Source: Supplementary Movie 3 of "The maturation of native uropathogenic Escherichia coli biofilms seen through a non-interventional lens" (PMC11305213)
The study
The authors follow undisturbed biofilms of uropathogenic E. coli on agar, using a fluorescent tracer mixed into the agar to study the extracellular matrix components curli and cellulose.

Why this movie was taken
It is one of three repeat time-lapses of strain UPEC12 carrying a GFP plasmid. A 10 µl drop of culture was dried on salt-free LB agar containing EbbaBiolight 680 and kept at 37 °C in an automated wide-field microscope (1.25x objective), imaged hourly for 72 h. Green is GFP in bacteria; red is the tracer, which fluoresces only when bound to its target and reports curli; overlap looks yellow to orange; grey is brightfield. The two frames seen are single-panel overlays of part of one colony; the caption also mentions separate channels. Displayed brightness may be affected by automatic thresholding. Clock at top right (h:min:s); scale bar 2000 µm.

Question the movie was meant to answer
How do the colony and its bacterial and curli signals change over time, and where?

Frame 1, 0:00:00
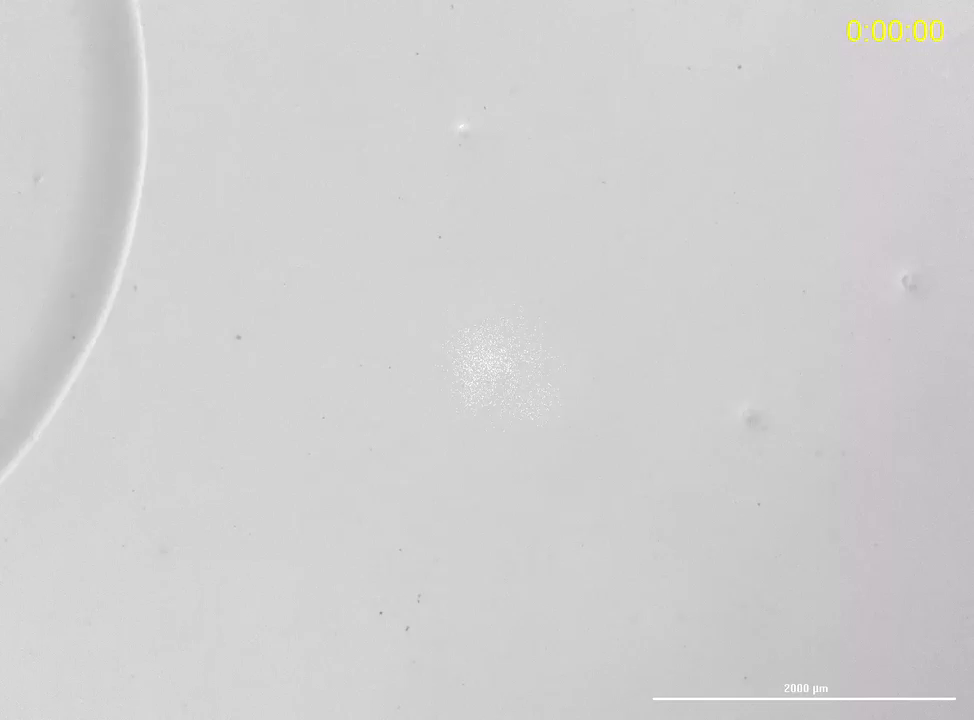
Uropathogenic *E. coli* of strain UPEC12 are about to grow from a small inoculum into a colony biofilm, a dense community on agar in which cells draw nutrients from below and oxygen from above. In other work, *E. coli* entering stationary phase switch on the regulator CsgD through RpoS and cyclic di-GMP. CsgD drives secretion of curli subunits, which polymerise into amyloid fibres on the cell surface, and it promotes cellulose synthesis; together these bind cells into a stiff, often wrinkled sheet. Low salt favours this programme. Many laboratory strains repress curli at 37 °C, but some clinical isolates do not. Here GFP reports the bacteria and EbbaBiolight reports curli, so the movie asks when and where matrix follows growth.

At time zero the inoculum is probably the region enclosed by the smooth arc, the edge of the dried drop; most of the field is bare agar into which the colony could expand. Neither GFP nor curli signal stands out inside the arc, so the cells are probably too sparse to register and have built no detectable matrix. The faint tint on the far side from the drop has no colony beneath it and is best read as background. The outward margin is unwrinkled, with no outgrowth yet.

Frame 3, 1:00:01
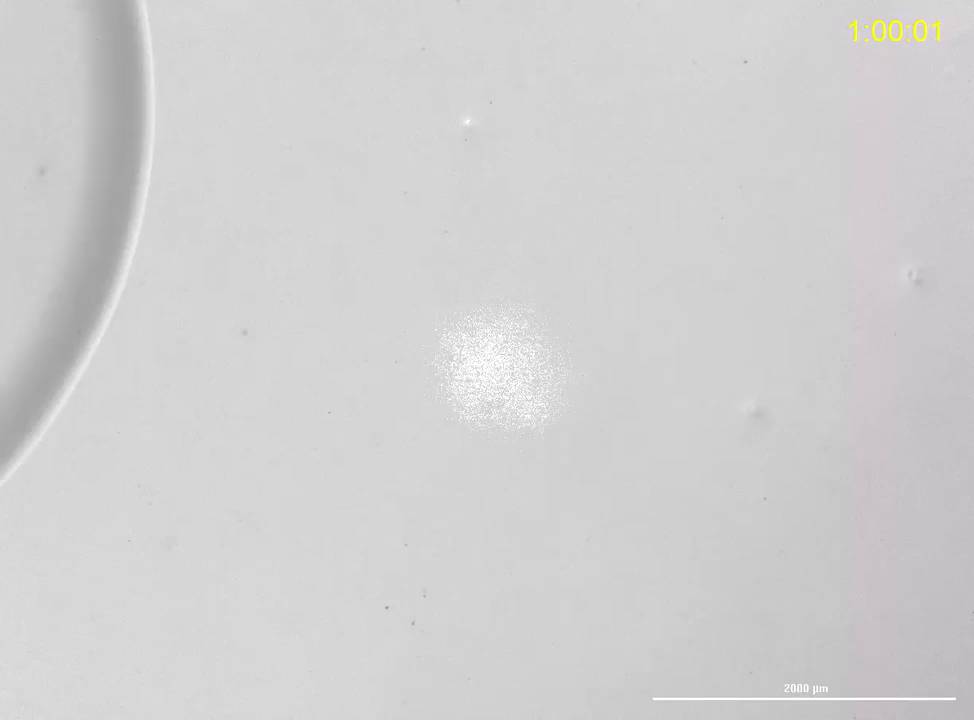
The inoculated cells are probably leaving lag phase and starting to divide, but the community has not yet spread onto fresh agar. The drop's edge shifts by only about 40 µm, and specks on the surrounding agar shift with it, so this is drift of the plate, not outgrowth.

The one change at the inoculum is a darker, more sharply bounded band, a few hundred micrometres wide, just inside the margin. Cells may be thickening there: drying drops often leave extra bacteria at their rim, and in rich medium at 37 °C *E. coli* can double once or more within an hour after lag. A change in focus or in the moisture and slope of the drop's edge could also darken it, so one interval does not establish growth.

Neither GFP nor curli signal has appeared in the inoculum. Absent curli signal fits the expectation that matrix follows crowding and slowed growth. The speckled patch on bare agar stays put while the specks drift, so it is probably an illumination effect, not a second colony.

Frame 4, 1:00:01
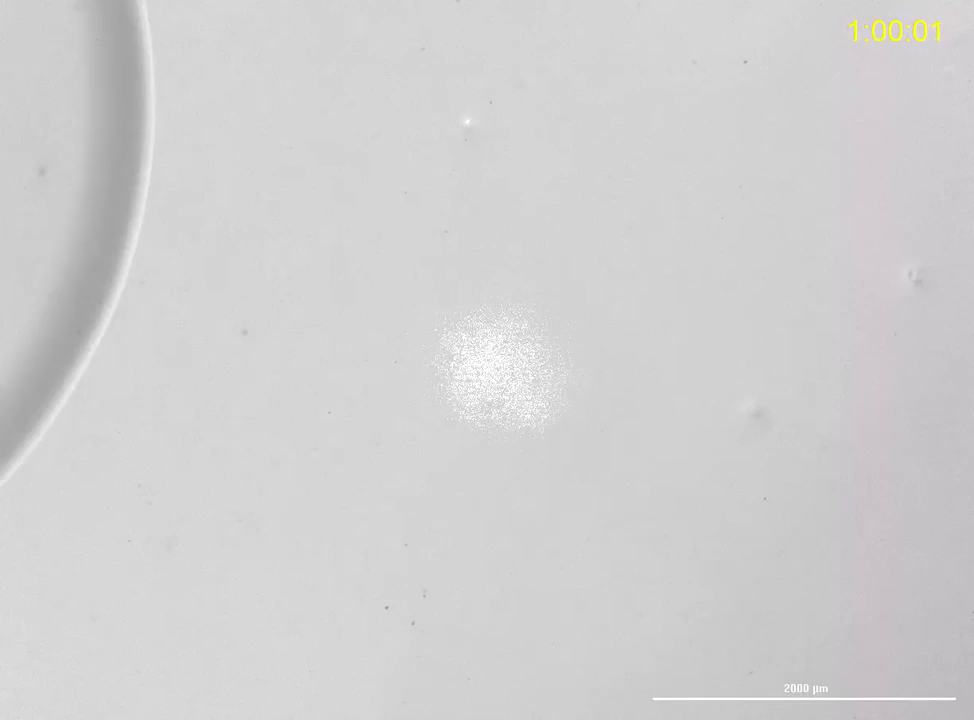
The bacterial community has not moved on, because both frames carry the same clock reading and appear to show a single hourly image twice. The drop's margin, the darker band just inside it and the specks on the surrounding agar all keep their places, and neither GFP nor curli signal has appeared in the inoculum.

This stillness therefore says nothing about whether the cells are dividing or still in lag phase, and it cannot settle whether the band is thickening growth or a change in the drop's edge. The next hourly image will be the first real test: dividing cells should make the band denser or begin to push the margin outward relative to the specks on the agar.

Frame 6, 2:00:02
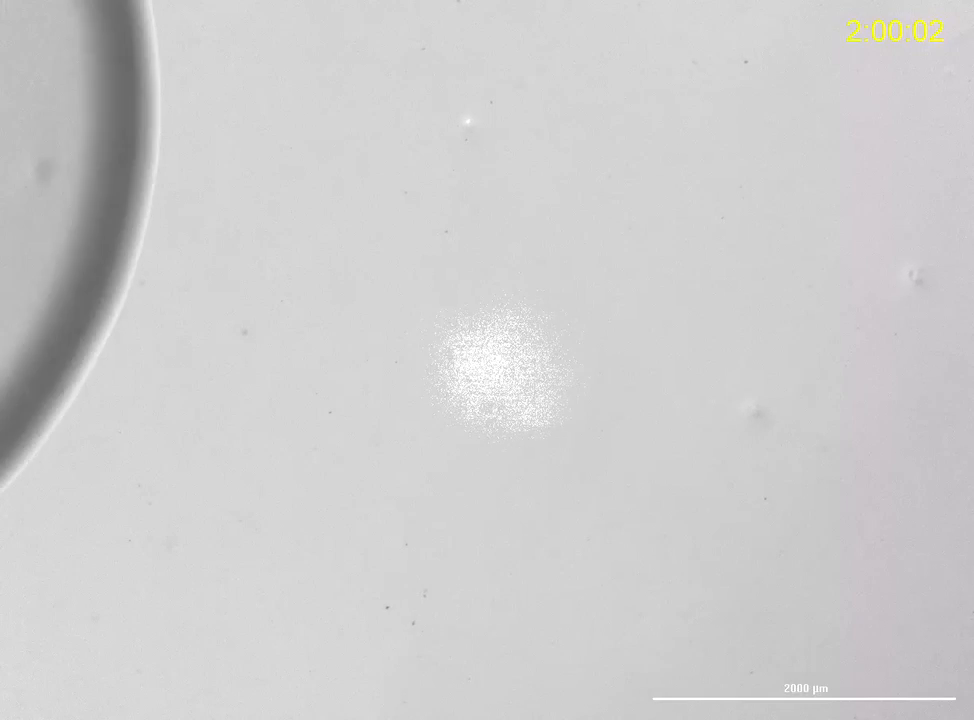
The bacteria are now most likely growing exponentially, and the inoculum is thickening into a young colony. Its interior has greyed and the band inside its margin has darkened strongly, while the surrounding agar is equally bright and its specks equally sharp, so a general lighting or focus change is unlikely. Denser cells would scatter more light, and a steeper edge would bend light away from the lens. A mark inside the drop has also blurred, as expected if the layer over it is thickening.

The margin has moved outward by roughly 40 µm while the specks beside it stayed put, so unlike the first-hour shift this is not drift. Dividing cells probably push their neighbours onto fresh agar, at a rate plausible for *E. coli* colonies, though water drawn from the agar could also swell and spread the edge.

Neither GFP nor curli signal stands out, so biomass is probably building before detectable matrix; the missing GFP probably reflects display threshold or low reporter level rather than absent cells.

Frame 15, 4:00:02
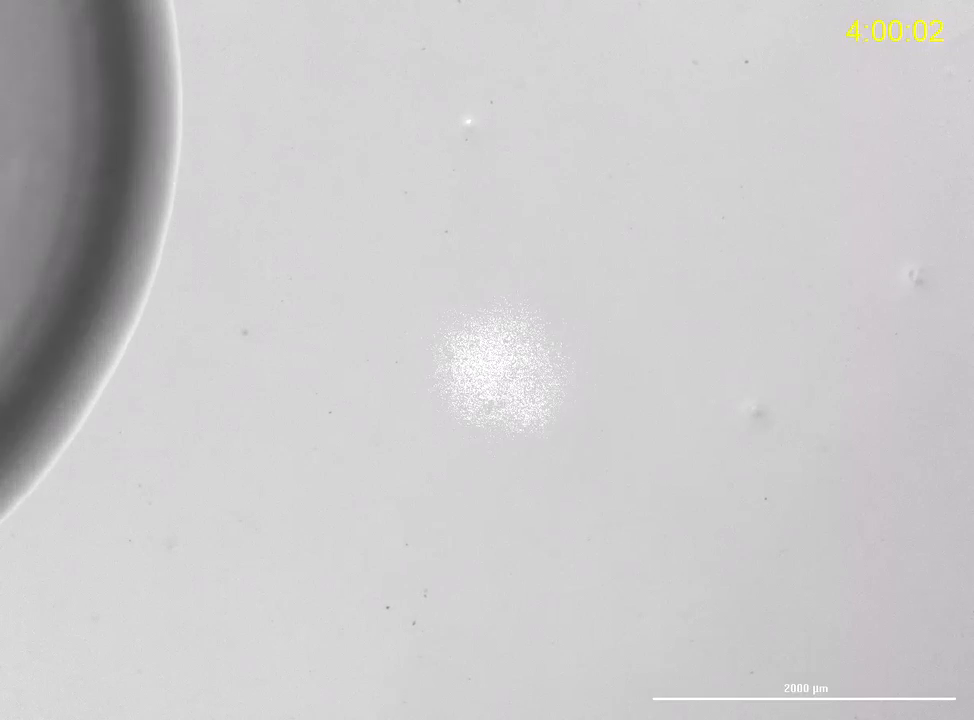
The bacteria keep multiplying, and the colony is now both thickening and spreading steadily. Its margin has advanced about 145 µm in two hours, roughly 70 µm each hour and faster than the previous hour's 40 µm. It has also covered a small speck on the agar just ahead of it, which confirms real outgrowth. Well-fed cells near the rim probably drive this by dividing and pushing outward. The pace is brisk for pushing alone, so osmotic uptake of water from the agar or surfactant-aided wetting may help. The smooth arc, without tendrils, gives no sign of swarming.

The interior has darkened strongly and hidden the mark inside the original drop, as expected if denser cell layers scatter more light. The dark band has widened, with a lighter slope outside it, probably a thinner advancing rim.

A very faint tint now appears inside the colony, but traces also mottle the bare agar, so background or display scaling explains it better than curli. GFP remains undetectable.

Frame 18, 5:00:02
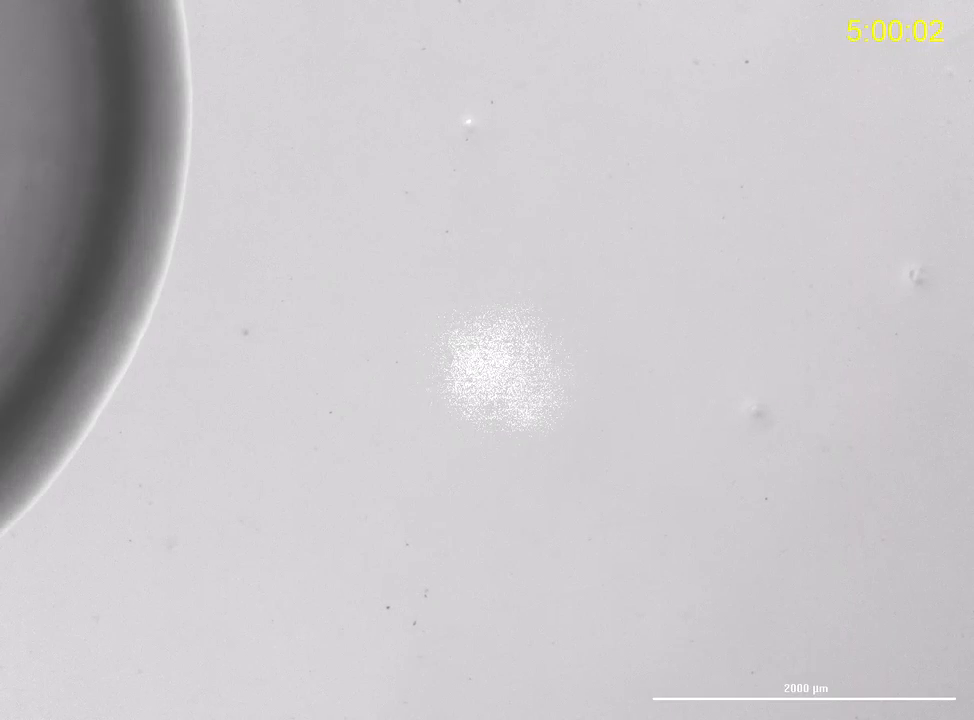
The bacteria keep spreading and thickening at an almost steady pace, so the colony is still building biomass before any detectable matrix. Its margin has advanced about 60 µm in the hour, close to the previous 70 µm per hour, while the nearby specks moved only a few micrometres. The advance is similar along the visible arc and the edge stays smooth, which suggests that cells around the rim have equal access to nutrients and oxygen.

The interior has darkened further, probably as more cell layers scatter light. The dark band's core has stayed nearly in place while the lighter slope outside it has widened. The thick shoulder thus seems to stay near the original deposit while newer, thinner growth extends outward. The band also depends on how the sloping surface bends light, so it is not a direct map of density.

Neither GFP nor curli signal stands out. The faint tint now lies more evenly across bare agar too, supporting background or display scaling.

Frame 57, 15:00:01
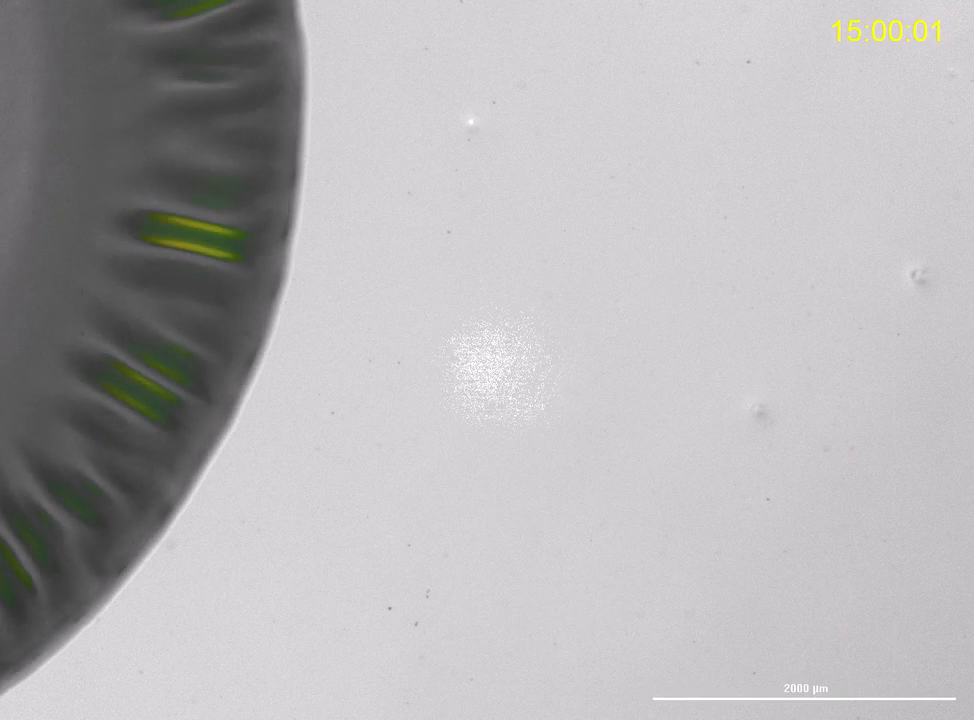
The bacteria have passed from plain growth to a mechanically linked biofilm, which has buckled. Spread first quickened: the margin moved about 65-70 µm per hour until 9-10 h, then about 95 µm per hour from 11 to 15 h, some 800 µm in all. Matrix may have helped, because in *Vibrio cholerae* it draws in water and swells the colony (PMC5569112), but faster growth is possible too. Thick growth extended almost to the margin by 11 h, so the thick shoulder did not stay near the original deposit, as I suggested.

Faint radial ripples appeared behind the rim at about 12 h and deepened into a ring of folds by 14 h, leaving the inner region and outermost edge smoother. Radial folds imply compression around the circumference: probably cells kept growing in a matrix-stiffened sheet held back by agar adhesion or by neighbouring material.

GFP was faint, with a trace of curli signal, in a fold at 14 h; by 15 h several folds show GFP, with curli overlapping in narrow paired lines, perhaps their two flanks. Curli could be enriched there, but a folded sheet also stacks more cells and fibres along the light path, and thresholding may hide weaker signal elsewhere. Curli probably began accumulating before it became visible.

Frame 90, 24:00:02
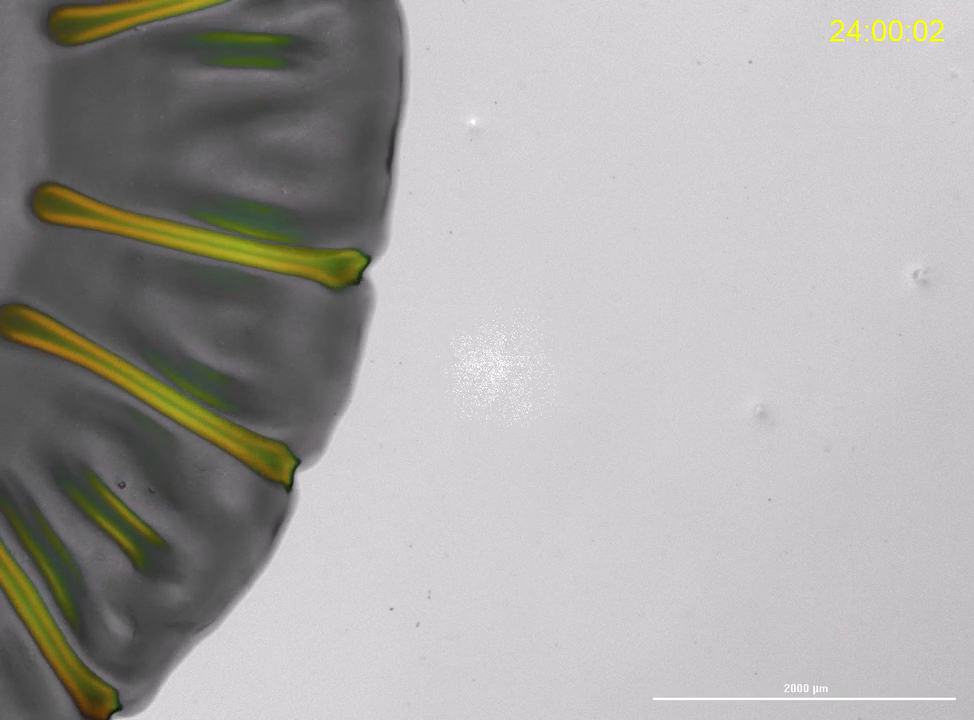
The biofilm is now relieving its compression through a few dominant folds rather than many small ones. By 17 h two radial folds had already reached the rim; afterwards the main folds lengthened both inward and with the advancing edge, one growing from about 0.7 to 2.2 mm overall. In other *E. coli* macrocolonies too, ridges propagate toward the centre (PMC6119863). Nearby wrinkles flattened or stayed short, as expected if a deep fold takes up surplus sheet and relaxes its surroundings.

The margin still advances, though at about 70 µm per hour rather than the 95 µm per hour reached as buckling began, so cells keep growing while matrix builds. It has become scalloped, notched where folds meet it, probably because material there goes into the fold rather than outward.

Curli signal now runs along the dominant folds with GFP, and smaller folds show it on their flanks. Its share is greatest toward the inner ends, perhaps because older, nutrient-limited cells make more curli or lose GFP. Stacked layers and display thresholding could still exaggerate the folds, so the dim sheet between them need not lack curli.

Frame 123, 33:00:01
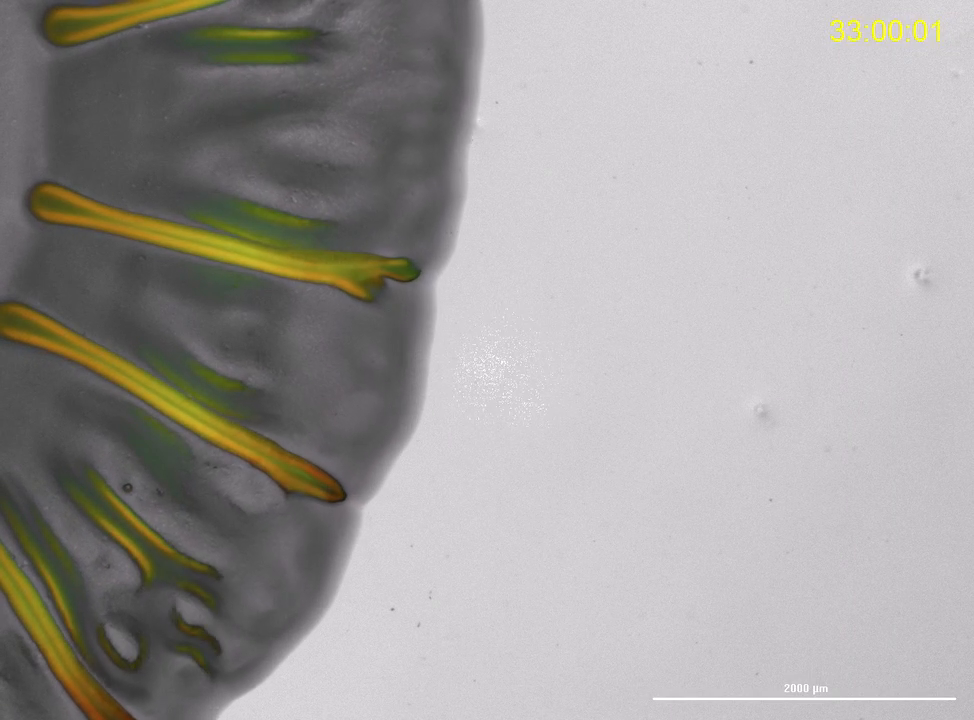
The biofilm is still growing, but its outward spread is slowing while compression keeps generating folds. The margin slowed gradually from about 70 µm per hour at 24-25 h, through about 55 at 27-28 h, to about 40 by 33 h, perhaps as nutrients dwindle or matrix stiffens the rim. Buckling therefore came well before the slowdown. In another *E. coli* strain, delamination likewise began before or with the slowing of spread (PMC8579398).

The dominant folds' inner ends have stayed put, so these folds now lengthen only outward, by nearly 400 µm. They no longer keep up with the rim: their tips, at the margin at 24 h, now sit behind a smooth strip with slightly shallower notches. One tip has forked. Between the dominant folds near the lower rim, a smaller fold has split into a Y, and curved ridges and a closed ring have formed from about 28 h. Non-radial shapes suggest compression there is no longer purely circumferential, perhaps with local detachment from agar.

Curli signal outlines these new ridges and has risen relative to GFP at some outer fold tips, so my age-based explanation for curli-rich inner ends looks incomplete. Low GFP in newly formed tip material or display scaling could contribute.

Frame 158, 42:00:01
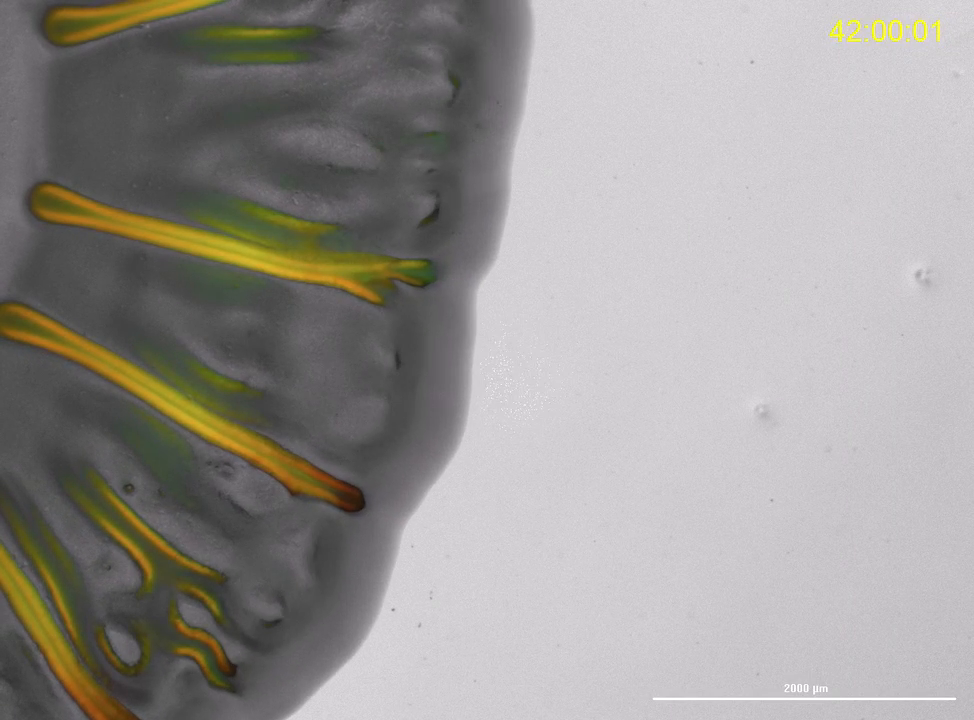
The biofilm is shifting from spreading to internal buckling. Its margin now advances only about 30-35 µm per hour, down from about 40 at 33 h, which fits dwindling nutrients or a stiffer, drier surface. The dominant folds have extended only about 100-130 µm while the rim moved roughly 300 µm, so the smooth strip beyond their tips has widened: this young outer growth is probably too thin, or too poor in matrix, to buckle.

From about 38-40 h, short dark creases sharpened about 500 µm behind the margin, several running along the arc rather than radially. They suggest radial compression where the stiff inner sheet pushes against the smoother rim, supporting the earlier non-radial ridges, though a local step in thickness could look similar.

One dominant fold's tip has become strongly curli-weighted. GFP did not clearly fall at fixed points just behind it; instead curli signal rose there, and the newest tip material carried little GFP from the start. The forked tip of the neighbouring fold, by contrast, stays GFP-weighted. Local cell physiology, such as oxygen-limited GFP maturation or plasmid loss, may therefore matter. Curli signal also strengthened along the wavy ridges, which lengthened and partly joined.

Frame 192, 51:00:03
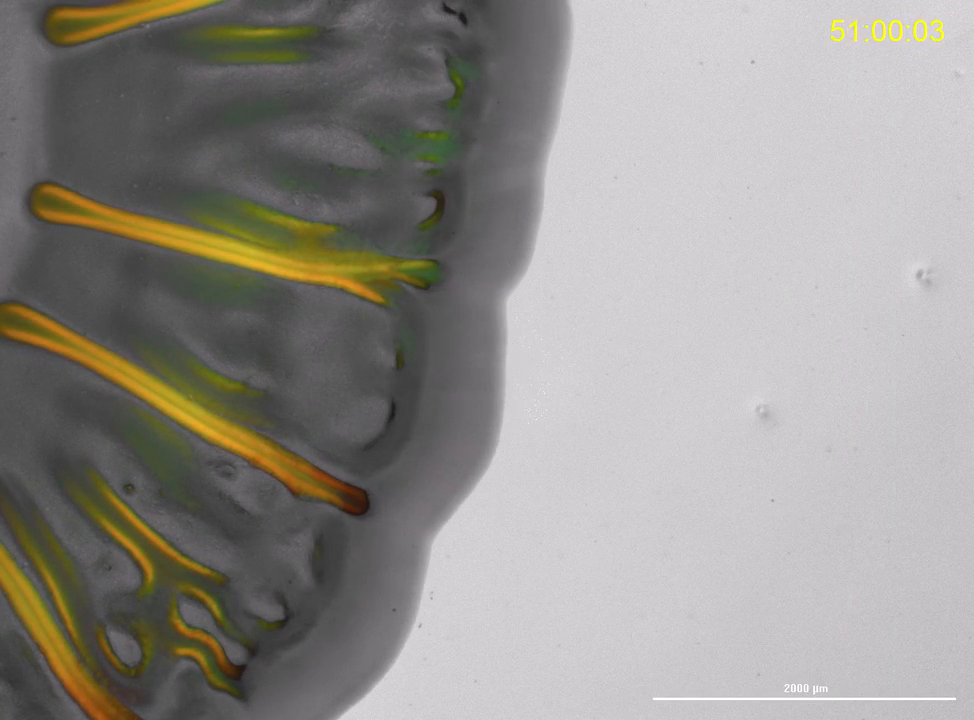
The biofilm has split mechanically into a nearly fixed, folded interior and a smooth rim that is still growing. The margin advanced roughly 25 µm per hour, continuing its slowdown, but the dominant folds lengthened only about 20-35 µm in nine hours and the creases barely moved. Growth now probably comes mainly from rim cells reaching fresh nutrients, while the interior is slowed by starvation and held by its matrix.

The creases are deepening where they stand, and now lie roughly 700 µm behind the margin. They became darker and more curved, a new arc-shaped one sharpened between two dominant folds, and GFP and then some curli overlap appeared along several. This supports radial buckling at the stiff sheet's outer boundary, although stacked material alone could lift their signals above threshold.

The dominant folds have shifted modestly toward curli signal because curli keeps rising, by roughly a tenth or less, while GFP stays level. Starving cells could plausibly keep making curli, or more tracer could reach existing fibres, while GFP output balances its loss. Little signal in the rim suggests thin or young growth, not proven absence of curli; in another *E. coli* strain matrix production starts only behind the outer rim (PMC6119863).

